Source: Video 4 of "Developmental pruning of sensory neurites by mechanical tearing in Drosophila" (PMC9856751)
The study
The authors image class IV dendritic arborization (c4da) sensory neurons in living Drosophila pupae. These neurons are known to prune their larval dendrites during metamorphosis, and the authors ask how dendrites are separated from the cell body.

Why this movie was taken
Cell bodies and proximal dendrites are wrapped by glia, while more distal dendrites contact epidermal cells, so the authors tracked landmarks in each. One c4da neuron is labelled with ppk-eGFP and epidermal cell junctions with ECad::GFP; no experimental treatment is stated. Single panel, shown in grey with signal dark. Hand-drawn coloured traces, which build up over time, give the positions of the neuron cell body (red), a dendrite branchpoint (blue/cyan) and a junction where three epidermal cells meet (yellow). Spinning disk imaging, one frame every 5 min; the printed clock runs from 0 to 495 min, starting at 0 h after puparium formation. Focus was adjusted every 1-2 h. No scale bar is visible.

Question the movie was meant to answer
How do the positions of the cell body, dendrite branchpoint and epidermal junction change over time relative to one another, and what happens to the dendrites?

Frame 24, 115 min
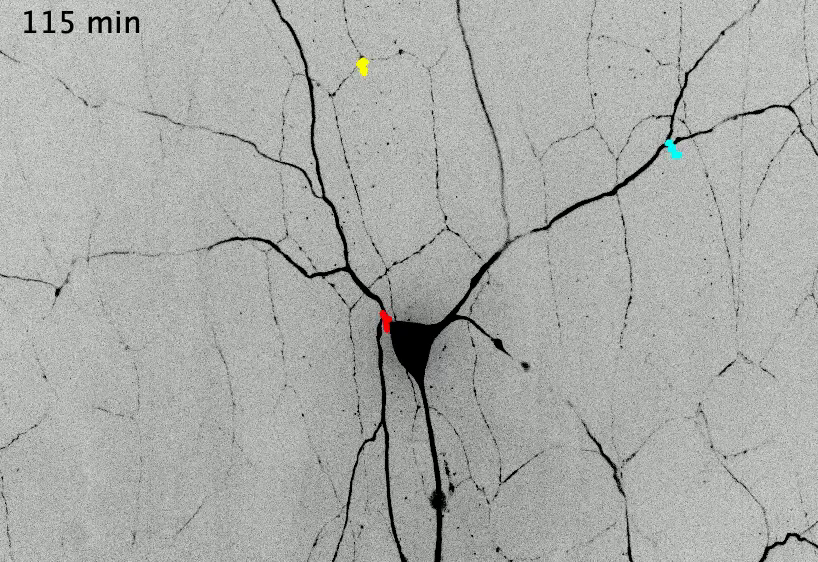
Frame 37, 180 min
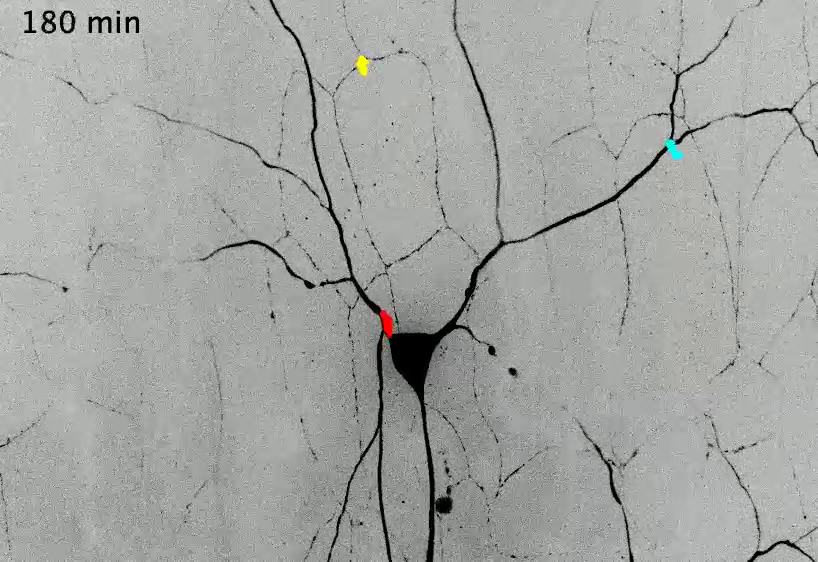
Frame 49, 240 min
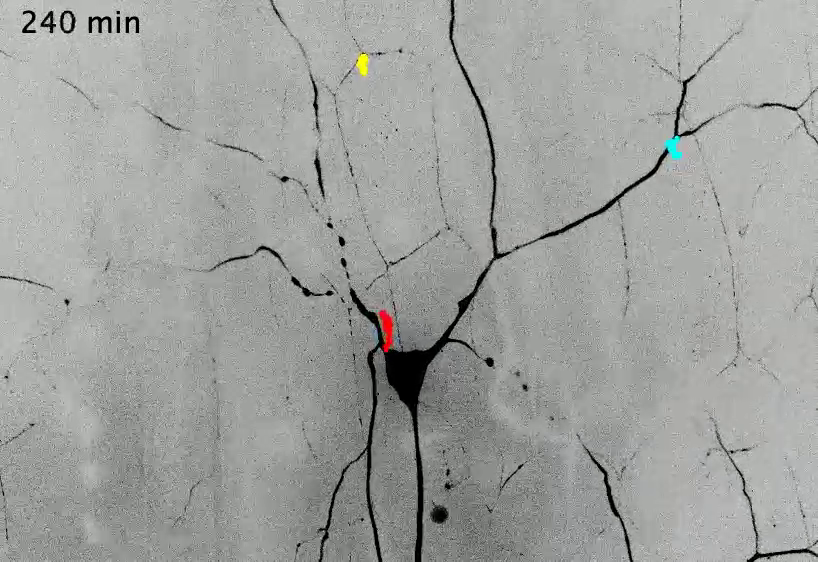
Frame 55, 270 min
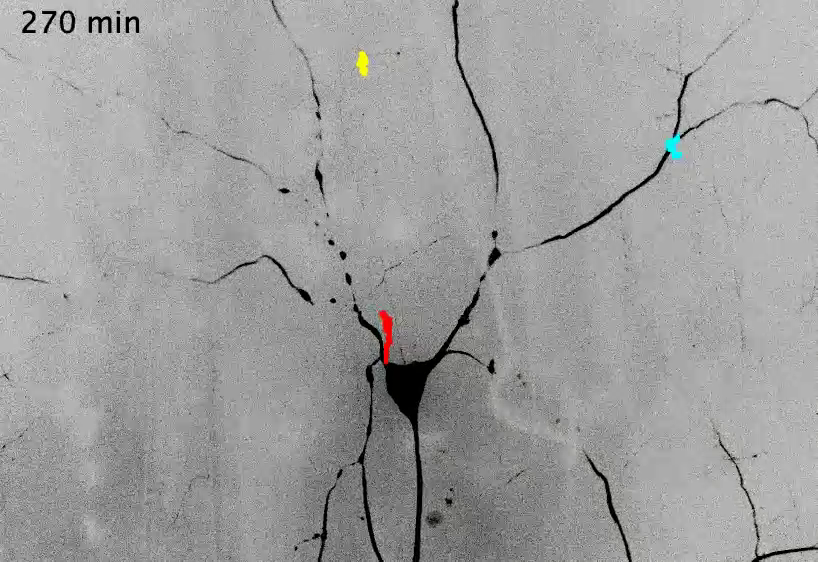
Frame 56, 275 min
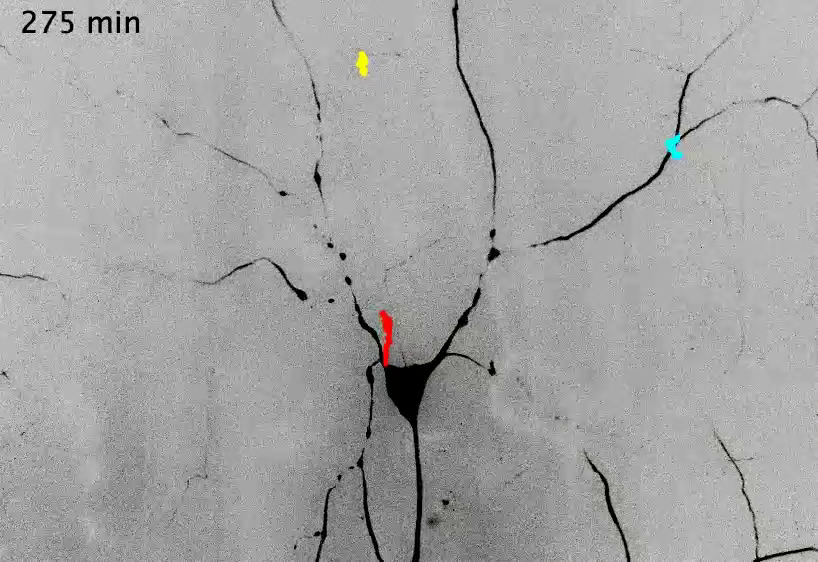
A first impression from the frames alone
The axon stays straight while the soma moves toward it, whereas the parallel dendrite buckles. Seen: between about 115 and 390 min the soma moves nearly two cell-body widths along the axon direction. The axon, straight since about 65 min, shows no bow or kink. The neighbouring axon-side dendrite kinks beside the soma by 240 min and then beads. Inference: a passive axon fixed further along should go slack. Staying straight suggests that the axon shortens, that it is carried with its surrounding nerve or glia, or that axonal tension tows the soma. The background and notes treat the axon only as the process that survives. It may be part of the mechanical drive or mark the layer that moves.

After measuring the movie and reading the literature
Axon stays straight while its cell body moves
In one movie of a fly sensory neuron shedding its dendrites, the cell body moves towards its axon and the axon does not go slack in the image while the dendrite beside it bends and breaks; whether the axon slides, shortens, dips out of view or pulls was not tested.

When class IV sensory neurons prune in the fly pupa, the cell body shifts relative to the skin, and this movie was made to show it. The first reader noticed that the axon stays straight although the cell body moves along it, whereas the dendrite beside it bends.

What is seen, in one neuron: from 115 to 395 min the soma travels about 87 px axon-wards. Five other patches move 1-36 px, so the soma moves relative to them, though the tissue below it is not still. The visible axon never goes slack. Its excess length falls from about 0.5% at 115 min to 0.2% or less around 300-400 min, partly because less of it remains in view; a fixed 80-px window stays below 0.2% until 375 min, then shows a slight bend. An axon pinned at the frame edge should bow by about 45-50 px; it bows by less than 10. The same measure detects the neighbouring dendrite's bend, 0.5% to 2.2% by 275 min. Two corrections: the axon keeps a shallow bow until about 180 min, and the dendrite's first fork travels with the soma (33 of 43 px), so it is not simply held by epidermis.

What is untested: cause. There is no axon mark, z-stack or axon cut. My preferred reading, about even odds, is that soma and proximal axon move together in the nerve/glial layer and run out of the frame.

The other movies do not settle it: 0 of 4 show a straight axon with the soma moving relative to skin. Video 3 looked promising, because its visible axon shrinks from 138 to 45 px and stays straight as the soma advances 122 px. But severed dendrites move down with the soma, so the whole tissue moves and the fading axon end may only be a depth limit. Its axon is straight in both directions of soma motion, so straightness does not identify a driver. A hooked axon-side dendrite appears there without axon-ward motion, at an original branch point.

Alternatives remain. Drosophila axons hold rest tension, and unstretched ones straighten within 5 min (PMC5660205), the frame interval here. Slack may lie in depth. Towing is not excluded, and nothing here favours it.

The paper plots this movie's soma-epidermis separation with dendrite stretch and shear (Fig. 2, Fig. S3). I found no axon mechanics in the passages read. What is left as new is a small single-neuron description consistent with known axonal tension and glial wrapping.

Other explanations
1. A pre-tensioned or contractile axon takes up slack without driving the soma (about 0.25). FOR: unstretched Drosophila embryonic motor axons buckle, then are straight within 5 min, one frame here (PMC5660205). AGAINST: that paper reports thickening from volume conservation, and no clear widening is seen, but the axon is saturated, so this is weak. Video 3 width did not rise either (3.1-3.9 px), but its shrinking axon may be a depth limit.

2. Slack hidden out of the image plane (about 0.15). FOR: published images are maximum projections unless marked single-plane; axons fade with depth in V3 and V5. AGAINST: tens of px of slack would have to lie almost wholly in depth.

3. Axon tension tows the soma (about 0.07). FOR: not excluded. AGAINST: all three printed traces, including the epidermal one, move late on; in Video 3 the soma reverses along the axon (y 459 -> 397 -> 519 in about an hour) with the axon straight both ways, so straightness does not report who pulls.

4. Drawing, drift or splicing artefact (<0.03). AGAINST: masks and template tracks agree; the blank 110-min frame was skipped.

DENDRITE: compression by soma approach fits, but so do weakening and retraction of a beading dendrite. In Video 3 a hooked axon-side dendrite is seen at 195-255 min with soma y constant at 459-460, at an original branch point.

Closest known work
NEAREST: PMC5660205 (opened by keyword). SAME: Drosophila axons hold rest tension; unstretched axons buckle, then straighten within 5 min. DIFFERS: exposed embryonic motor axons under imposed stretch. LEFT AS NEW: only a single-neuron description that a sensory axon shows no in-frame slack while its soma moves axon-wards during pruning.

PMC9856751 (source, opened by keyword): SAME: soma shifts relative to epidermis and distal dendrites; glia/epidermis boundary; mechanical tearing. DIFFERS: pulled dendrites, not the axon or axon-side dendrite.

PMC3223219 (opened by keyword): short peripheral nerves are said to put the nerve cord under tension. DIFFERS: larval mutant, no soma motion or pruning.

PMC11267989 (opened by keyword): review; c4da axons and proximal dendrites are glia-wrapped, which may affect mechanical severing. No axon mechanics.

PMC5478281 (seen in search only): axon tension and zippering in culture; distant.

Eight searches showed no paper on axon behaviour during pupal c4da soma movement.

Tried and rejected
Axon fiducials by width and curvature kymographs: bands before 200 min coincide with a round cell and fine neurites over the axon; none usable later. Width as a test of shortening: saturated. Soma y against axon excess length: r = -0.66, confounded by the shortening visible axon. Right-hand junction and left epidermal patches: low correlations, quoted only as weak. First measuring script failed on an import and first tracking run gave no output; both were rerun.

Video 3 as proof of axon sliding: I first leaned on it and now withdraw this, because distal dendrites move with the soma there. Its axon is also not always straight by the tracer: excess 0.0038 at 95, 0.0127 at 145 and 0.0043 at 195 min; 0.018 at 280 min contradicts the frame and looks like a tracing error.

